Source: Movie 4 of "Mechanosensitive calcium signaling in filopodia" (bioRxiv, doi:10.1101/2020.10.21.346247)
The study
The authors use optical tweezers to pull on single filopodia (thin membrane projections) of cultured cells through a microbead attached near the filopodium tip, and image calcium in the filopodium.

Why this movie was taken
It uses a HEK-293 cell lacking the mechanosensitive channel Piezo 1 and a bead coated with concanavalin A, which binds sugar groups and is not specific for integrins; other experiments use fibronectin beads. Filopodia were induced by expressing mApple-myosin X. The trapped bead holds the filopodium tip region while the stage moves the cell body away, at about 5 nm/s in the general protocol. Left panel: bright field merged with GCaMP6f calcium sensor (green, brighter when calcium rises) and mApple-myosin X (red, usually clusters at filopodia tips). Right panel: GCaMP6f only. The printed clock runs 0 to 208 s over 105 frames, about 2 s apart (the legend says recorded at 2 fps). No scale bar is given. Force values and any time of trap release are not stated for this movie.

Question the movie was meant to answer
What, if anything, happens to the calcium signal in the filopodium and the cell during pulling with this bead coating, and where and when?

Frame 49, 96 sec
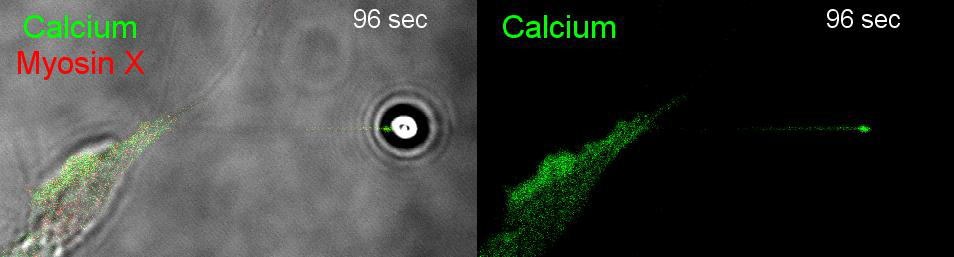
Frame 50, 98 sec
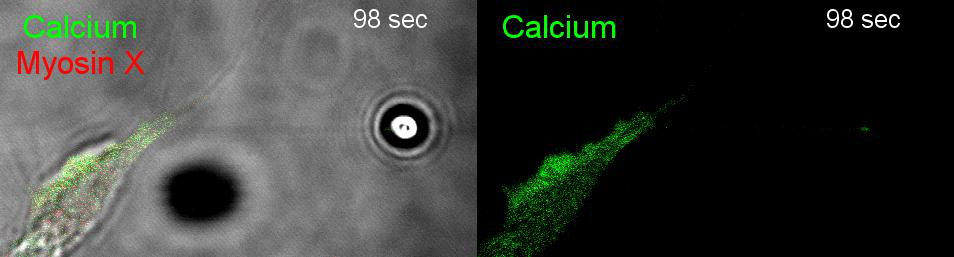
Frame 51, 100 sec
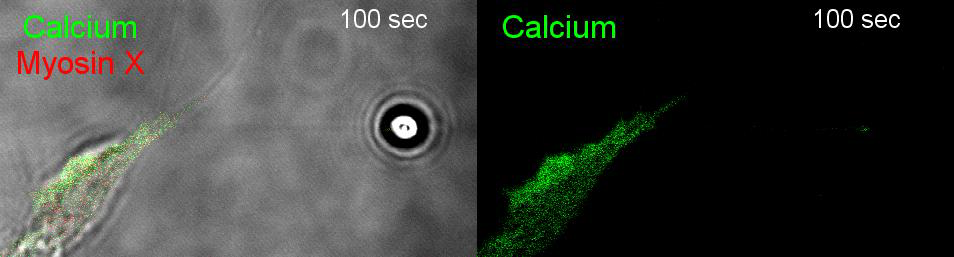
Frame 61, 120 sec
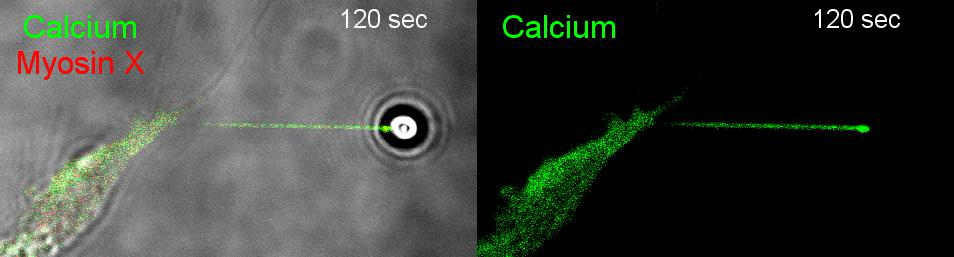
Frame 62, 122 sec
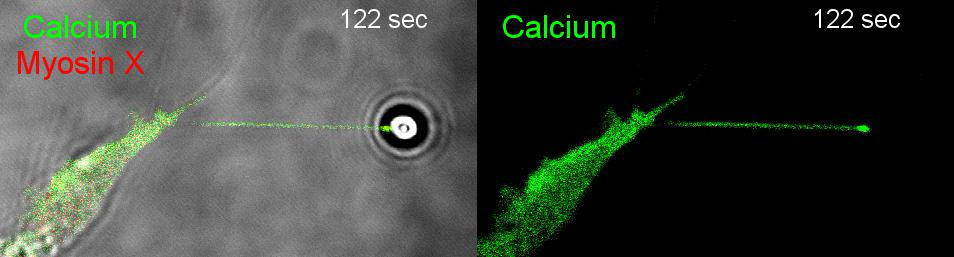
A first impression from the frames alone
Repeated tip-centred calcium transients without Piezo 1 and without an integrin-specific coating. Seen: after about 90 s with only a faint speck, the shaft lights at 92-96, 104, 110-112, 118-122, 154, 158, 168-170, 174-182, 188-194 and 198-200 s, usually brightest at the bead and clearing within a few seconds with the bead still held. At 110-112 s the signal grows from tip-only to most of the shaft. Known from the background: this cell lacks Piezo 1 and concanavalin A is not integrin-specific. Inference: another entry route lies near the contact, for example voltage-gated or other stretch-sensitive channels. The trigger is unproven: the movie has no unpulled period or comparable unpulled filopodium, and concanavalin A cross-linking of glycoproteins could itself signal.

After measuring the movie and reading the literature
Pulled cell filament flashes calcium from its tip
In one cell lacking the force sensor Piezo 1, a thin projection pulled by a bead at its tip gave ten brief calcium flashes, each brightest beside the bead; the source paper itself reports, tests and explains this.

Stated first: this movie alone cannot show the cause. It has one pulled filopodium, no drug, no release and no unloaded bead, and load rises together with time. The mechanism comes from the paper's other experiments.

The flashes themselves are real. For 90 s the bead-held filopodium shows a faint speck; then ten events follow, 11 to 33 times the early tip level, each lasting 2-10 s. The count is stable at 9-10 across thresholds. The bead-side bin is brightest in 26 of 26 event frames, and the shaft fades from tip to base in 25 of 26. A wider tip could exaggerate the first number but not the second. Bead focus changes by only 3%, and a neighbouring process of the same cell stays dark.

Contrary to the first reader, a low-load period exists: the bead is still for about 60 s, has moved about 1 px toward the cell before the first flash, and reaches 7 px at the end. Using a same-sized bead for scale and the stated stiffness, I infer roughly 20 pN of added load at onset, uncertain and low beside the paper's 78 +/- 22 pN mean.

Several measurements go against a simple load gauge. Firing pauses for 30 s under rising load, peaks do not grow with displacement (p 0.17, n=10), and bead steps do not precede flashes. One of ten events coincides with a cell-body rise, but the body also changes at other times without a flash.

Other movies: 2 of 2 unblocked pulled movies with calcium flicker; 1 of 1 calcium-free movie has a silent shaft. Its tip speck still rises slowly, so slow tip brightening is not evidence of entry. Two of four unloaded filopodia show a single excursion.

The paper reports this finding outright: legend, text and plots in Figs 2 and S2. It did most tests the first reader asked for, including unloaded concanavalin A beads, EGTA, thapsigargin and TRPV4 block. The L-type claim is partial: 13 of 23 filopodia still fire under amlodipine, one with a clear train, and a blocked one still brightens at its tip. The first force sensor remains open, as the authors say.

Nearest other papers opened are PMC5146291 (L-type channels at filopodia tips) and PMC3907062 (periodic growth-cone entries), both without pulling. What remains new is only numbers for one filopodium.

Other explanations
1) Concanavalin A cross-linking or contact time, not force: about 7%. For: unloaded concanavalin A filopodia spike weakly (n=10) and this movie cannot separate load from time. Against: load raises the signal significantly; fibronectin beads act alike. 2) Spontaneous bursts: about 3%. For: 7/57 unperturbed filopodia burst, 2 of 4 boxes in Movie 1 show an excursion. Against: a train of 10 after 90 quiet seconds. 3) Store release: about 2%; against: thapsigargin 12/15 still fire, EGTA 0/10. 4) Membrane leak at the bead: about 2%; against: full recovery between events and reduction by amlodipine; not directly tested here. 5) Focus or volume artefact for the flashes: about 1%, but a likely part of the slow faint tip rise, since the tip speck also rises in calcium-free Movie 7. For the 122 s body rise: chance cannot be excluded, since the body changes by more than 10% at 22, 60, 64 and 82-86 s with no flash.

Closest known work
Nearest: the source preprint 10.1101/2020.10.21.346247 (opened), same movie and conclusion; nothing in the candidate is left as new beyond numbers for this one filopodium. PMC5146291 (opened by passages): L-type channels and calcium entry at Myosin X filopodia tips, no pulling, placed downstream of integrins. PMC3907062 (opened by passages): periodic spontaneous filopodial calcium entries in Xenopus growth cones through STIM1/TRPC1, no force. Not opened, abstracts only: PMC4337650 (tweezer traction and calcium oscillations by store release in calcium-free medium); PMC12118625 (about 20 pN pulls, but Piezo1-dependent flickers); PMC6689027 (filopodium pulling, no calcium in abstract).

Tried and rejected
Spliced frames: rejected. All-channel bead centroid: biased by green flashes and debris, replaced by blue-channel tracking. Bead steps triggering flashes, and peak height following displacement: not found. My earlier statement that the shaft outshone the tip at 122 s was wrong: that profile left out the tip blob; the tip stays brightest in 26/26 frames. My earlier claim that an unloaded filopodium flashes only once in Movie 1 is widened to 2 of 4 boxes. Movie 7 background box caught structure and was not used. Cell spread as a firm finding: downgraded, because similar body changes occur without flashes. Later journal version: not found in the open collection.

